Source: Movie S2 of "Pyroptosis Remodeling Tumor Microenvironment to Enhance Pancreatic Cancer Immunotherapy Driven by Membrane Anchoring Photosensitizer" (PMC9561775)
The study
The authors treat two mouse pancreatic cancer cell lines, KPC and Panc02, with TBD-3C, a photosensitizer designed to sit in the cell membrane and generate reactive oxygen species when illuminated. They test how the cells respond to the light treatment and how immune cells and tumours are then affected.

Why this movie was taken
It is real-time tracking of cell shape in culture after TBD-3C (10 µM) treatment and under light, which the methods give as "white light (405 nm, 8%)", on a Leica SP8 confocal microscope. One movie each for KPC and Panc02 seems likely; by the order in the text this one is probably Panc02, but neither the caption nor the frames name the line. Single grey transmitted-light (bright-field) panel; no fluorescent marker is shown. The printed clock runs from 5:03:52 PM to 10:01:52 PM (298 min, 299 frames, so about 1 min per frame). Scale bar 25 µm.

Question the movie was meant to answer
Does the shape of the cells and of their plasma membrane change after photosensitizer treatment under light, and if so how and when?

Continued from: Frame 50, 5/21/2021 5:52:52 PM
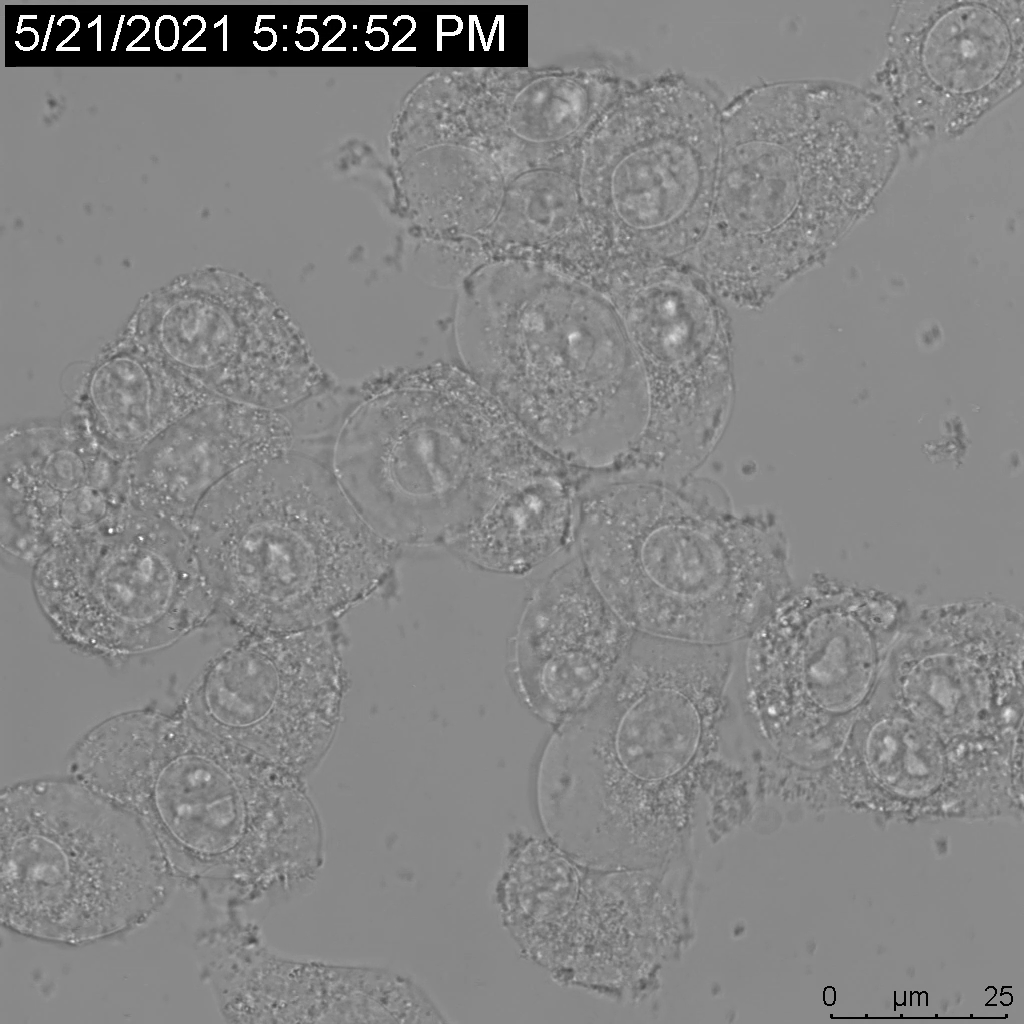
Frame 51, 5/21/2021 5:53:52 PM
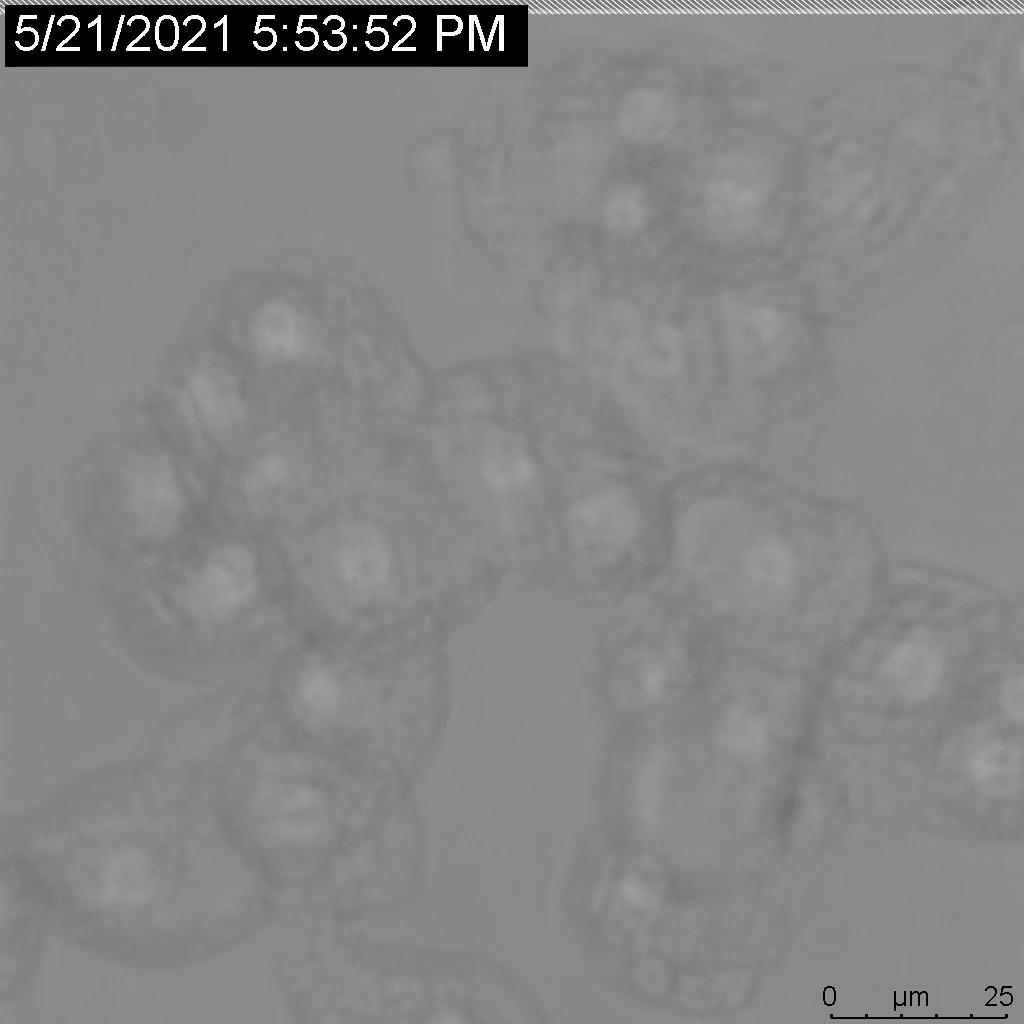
The cells show no biological change I can confirm over this minute: neighbours keep the same arrangement, and the swollen sheet remains attached. All the cells move together by roughly 12 µm without changing relative position, so the dish or stage moved rather than the cells migrating, and a large loss of focus came with the jump.

The missing granules and nuclear rims therefore do not mean that cytoplasm leaked out or envelopes broke down, and the compact bright centres are probably defocused nuclei and nucleoli rather than condensed apoptotic chromatin. The lower-centre cell still has a broad, pale region beside its nucleus, consistent with its fluid-filled bulge persisting, and no cell has visibly collapsed or detached. Fine blebs and membrane integrity cannot be judged here. The split between swelling and shrinking cells needs checking once focus returns, because outlines taken at different heights can mimic volume change.

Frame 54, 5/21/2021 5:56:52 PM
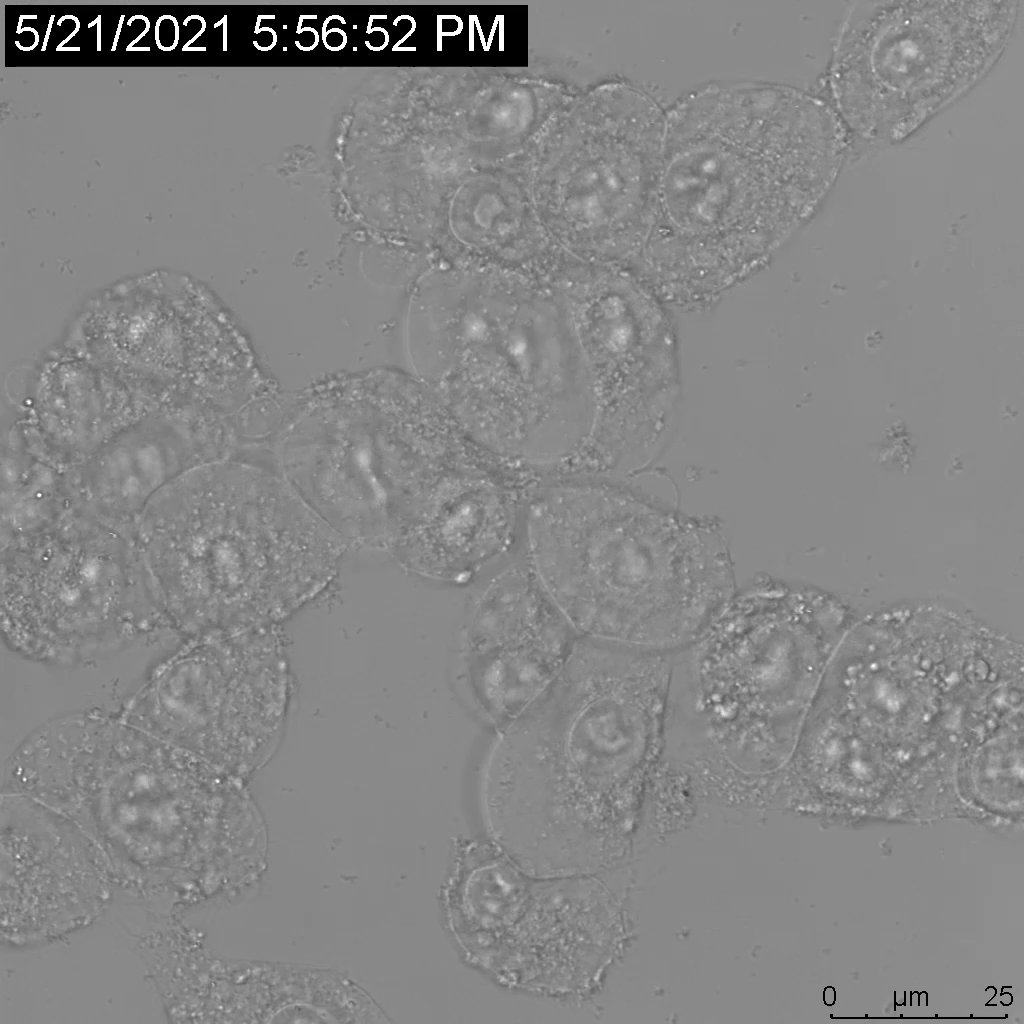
The cells come back into focus still swollen and attached, so the interval reveals their state more than it changes it; the shared sideways jump is again stage movement. The left cell of the upper pair is a broad, smooth oval with granules gathered to one side, and its border bows into the narrower, granule-packed right cell. This supports the split between swelling and shrinking cells, and suggests that pressure from the swollen neighbour contributes to the narrowing.

Several thin-rimmed, nearly granule-free blebs are clear, including one off the upper group, one in the gap between the left cluster and the central cell, and a faint one on that cluster's outer edge. Such closed rims mean membrane can still enclose fluid, although small leaks would be invisible.

The lower-centre cell keeps its broad bulge. Closed nuclear envelopes and distinct nucleoli confirm that the bright centres seen during the blur were defocus, not apoptotic condensation. Swelling with intact nuclei leans toward a lytic course, but no rupture is visible.

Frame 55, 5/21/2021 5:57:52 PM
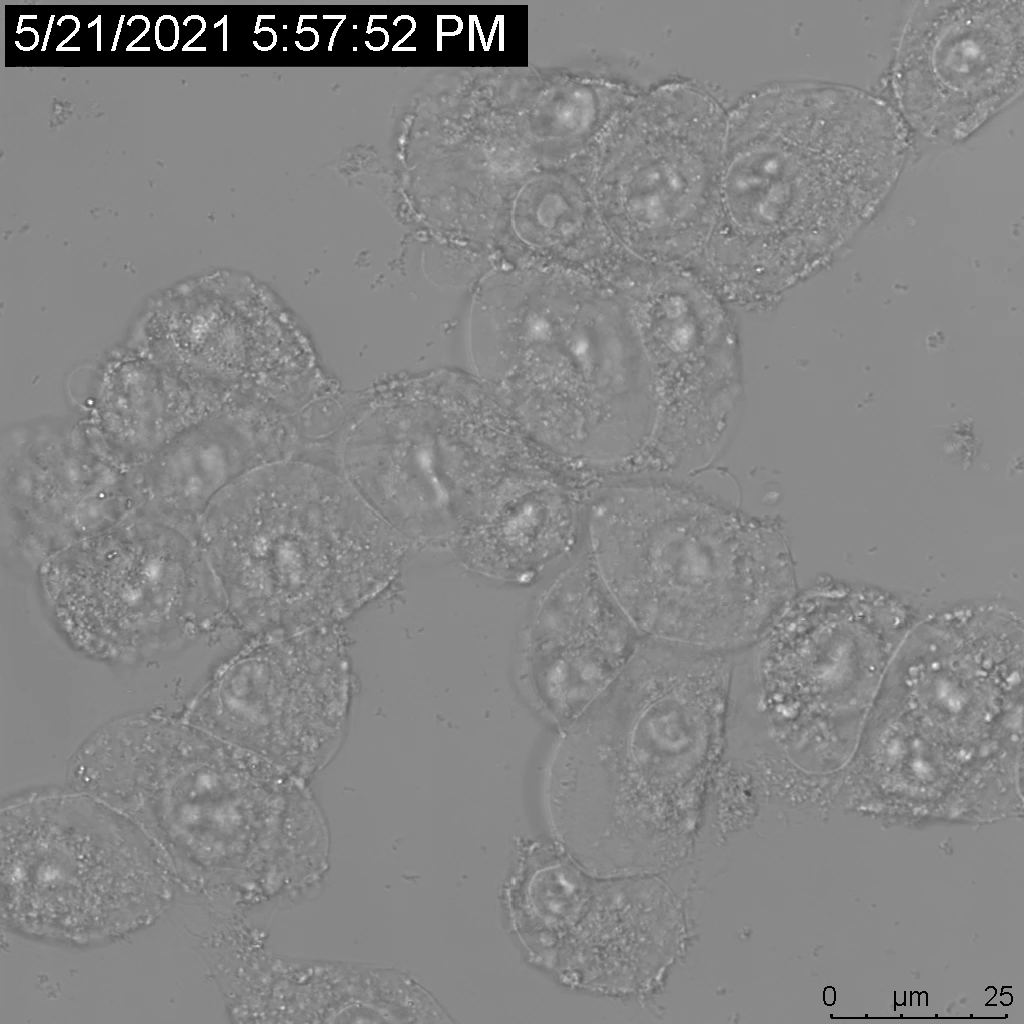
The cells make no confirmable change of shape in this minute. The whole sheet moves together by about 9 µm with neighbours in the same arrangement, so this is again stage movement, not migration. Focus stays nearly constant, which makes the stability itself informative.

The thin-rimmed blebs off the upper group, in the gap beside the central cell, at the centre-right border and on the left cluster's outer edge keep their size. In other cells, ordinary blebs expand for roughly 10–30 seconds and are then pulled back over one to two minutes as a new actin cortex forms and contracts inside them (PMC4632591). These show no retraction, and several have stood for half an hour, so cortical repair is probably failing or outmatched by internal pressure.

The swollen left cell of the upper pair still bows into its narrower neighbour, and nuclei remain closed. The blurred, granular cell now exposed at the left cluster's edge probably stands taller, but its rounding cannot be dated. No rupture is visible.

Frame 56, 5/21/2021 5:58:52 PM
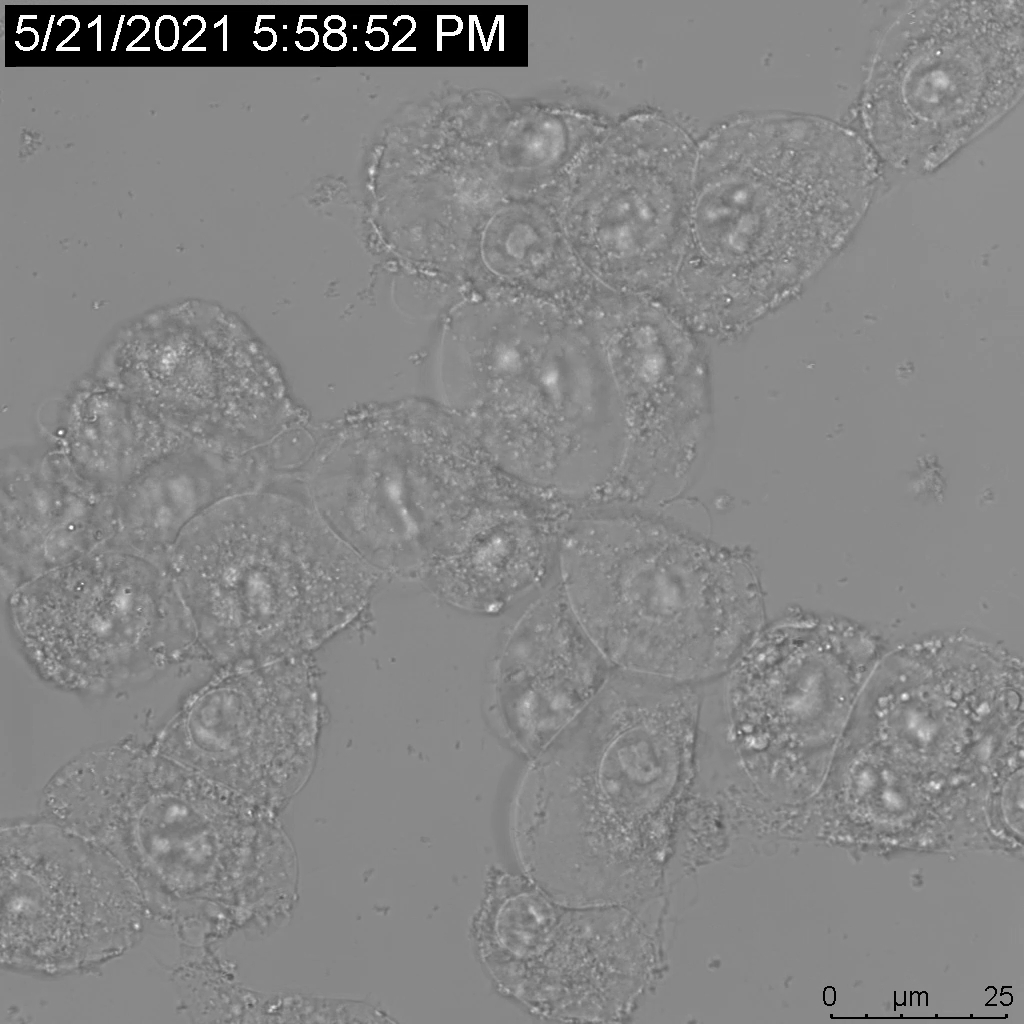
The cells hold their swollen state for another minute, and the blebs are again stable. The whole sheet moves together by about 6 µm with neighbours in place, so this is stage movement, not migration.

The blebs off the upper group, on the left cluster's outer edge and at the centre-right border show no clear growth or retraction. The one beside the central cell keeps its size while its rim and adjoining border sharpen, probably through a slight focus change. Two minutes without retraction strengthens the idea that cortical repair is stalled, while their closed rims suggest the membrane still contains fluid.

A small pale lobe may be emerging beneath the lower-left group, but the same focus change could have revealed it. The rounded, thin-rimmed body beside the right-hand group comes further into the field, so its formation cannot be dated. Closed nuclear envelopes and retained granules still show no wholesale rupture or apoptotic fragmentation.

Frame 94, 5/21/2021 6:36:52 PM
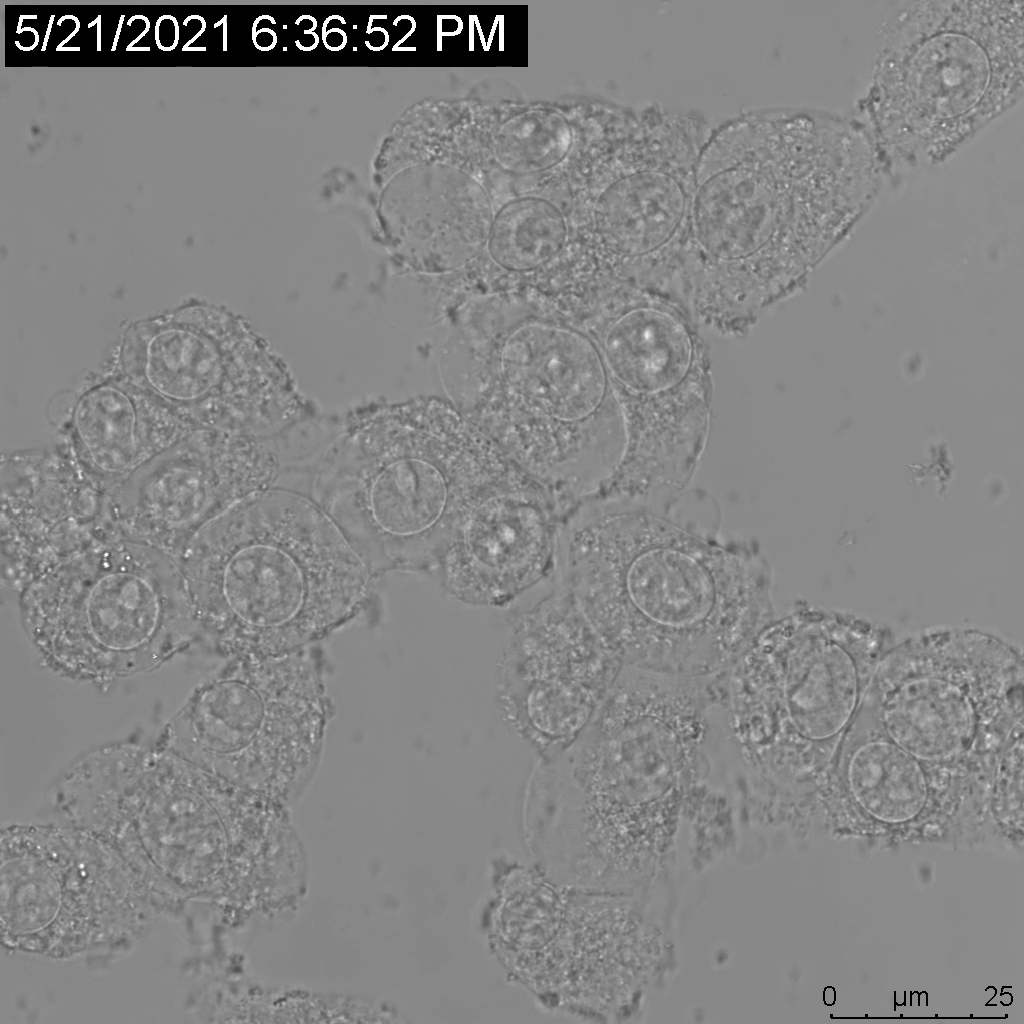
The cells have stopped expanding noticeably and now look almost static. Over 38 minutes they keep the same outlines, contacts and bulges, with no clear ruffling, migration or repair. Living cells would normally remodel their edges in that time, so the cytoskeleton is probably failing and ion gradients may have largely run down. The centre-right bleb persists without retracting, which supports stalled cortical repair.

The clear body that rounded up in the upper group before 5:53 is outlined again by 6:11 and stays about 15 µm wide. It lacks obvious nucleoli and grew by bending a straight border, so it is probably a fluid-filled lobe of cytoplasm or a bleb seen from above, though a large vacuole remains possible.

Round nuclear rims emerge across the sheet as focus moves higher, but nuclei already outlined keep their diameter, arguing against general nuclear swelling. Nuclei do not fragment, and no cell shrinks into apoptotic bodies. The bleb beneath the upper group dims to a faint arc and several plasma-membrane borders fade. Loss of cytosol through a leaky membrane could lower their contrast, but so could defocus, so lysis remains likely rather than shown.

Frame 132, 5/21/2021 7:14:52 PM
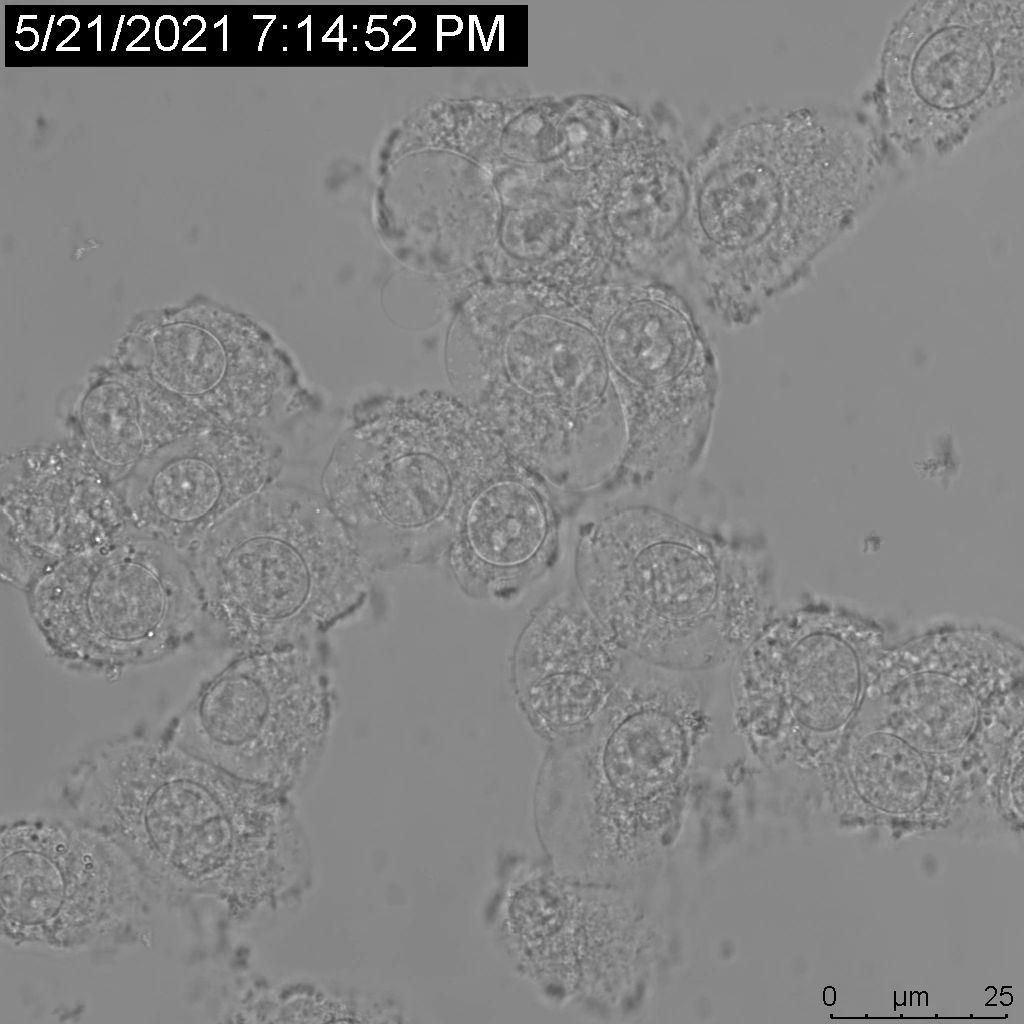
Swelling continues in places even though most of the sheet is inert. The large, clear body in the upper group's left cell widens by about 2 µm, to roughly 18 µm, and its rim now presses against the nearest nucleus while dark granules lie along its outer side. Water is probably still entering this compartment, whether swollen lobe, bleb or vacuole, perhaps drawn by trapped solutes and without active cell behaviour; a different focal height could explain part of the gain.

The bleb beneath the upper group shows its thin rim clearly again, at about 10 µm, so its earlier dimming was focus rather than rupture. The pale margin on the left of the cell below is also sharper, and the lower-centre bulge persists.

Elsewhere, cells neither ruffle, retract nor migrate, and nuclei keep their size without fragmenting. Failed volume control and cytoskeletal arrest still fit better than apoptosis, but rupture remains unseen.

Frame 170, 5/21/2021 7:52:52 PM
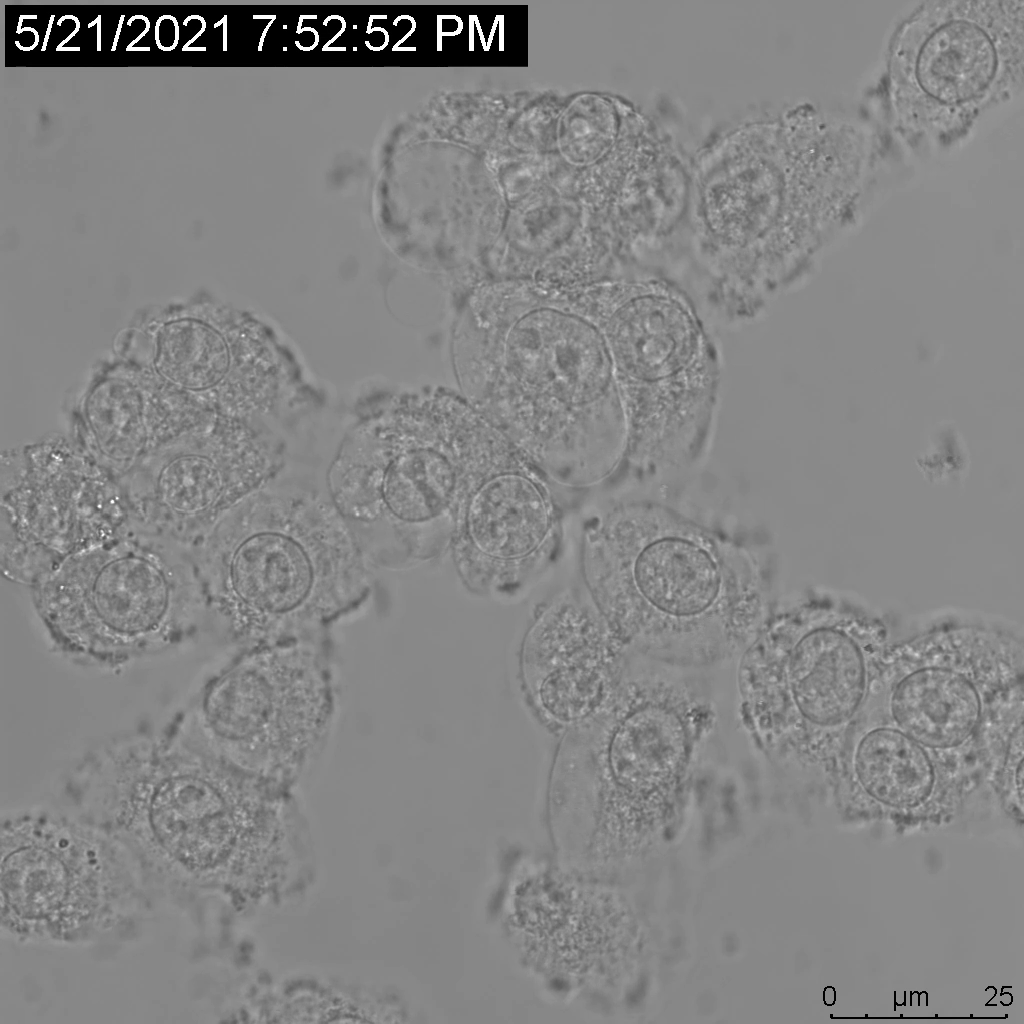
The cells are now close to a physical standstill: over 38 minutes no edge ruffles, no cell migrates and no bleb is pulled back, as expected if actomyosin and membrane repair have failed. The large clear body in the upper group shows no definite further widening, so water entry there may be nearing balance, and its rim looks less evenly curved, perhaps from lost tension or a different focal height.

The lower-centre cell's clear bulge narrows gradually, by about 1 µm relative to its nucleus, and a few other swollen margins sit slightly further in. Slow seepage through damaged membrane could cause this, but a rising focal plane would also cut a domed bulge where it is narrower, so it is not proof of leakage.

The right-hand nuclei sharpen while lower-left ones blur, which is focus. Where the rims can be followed, the nuclei keep their size and stay whole, again arguing against late apoptosis. I see no sudden collapse that would mark rupture.

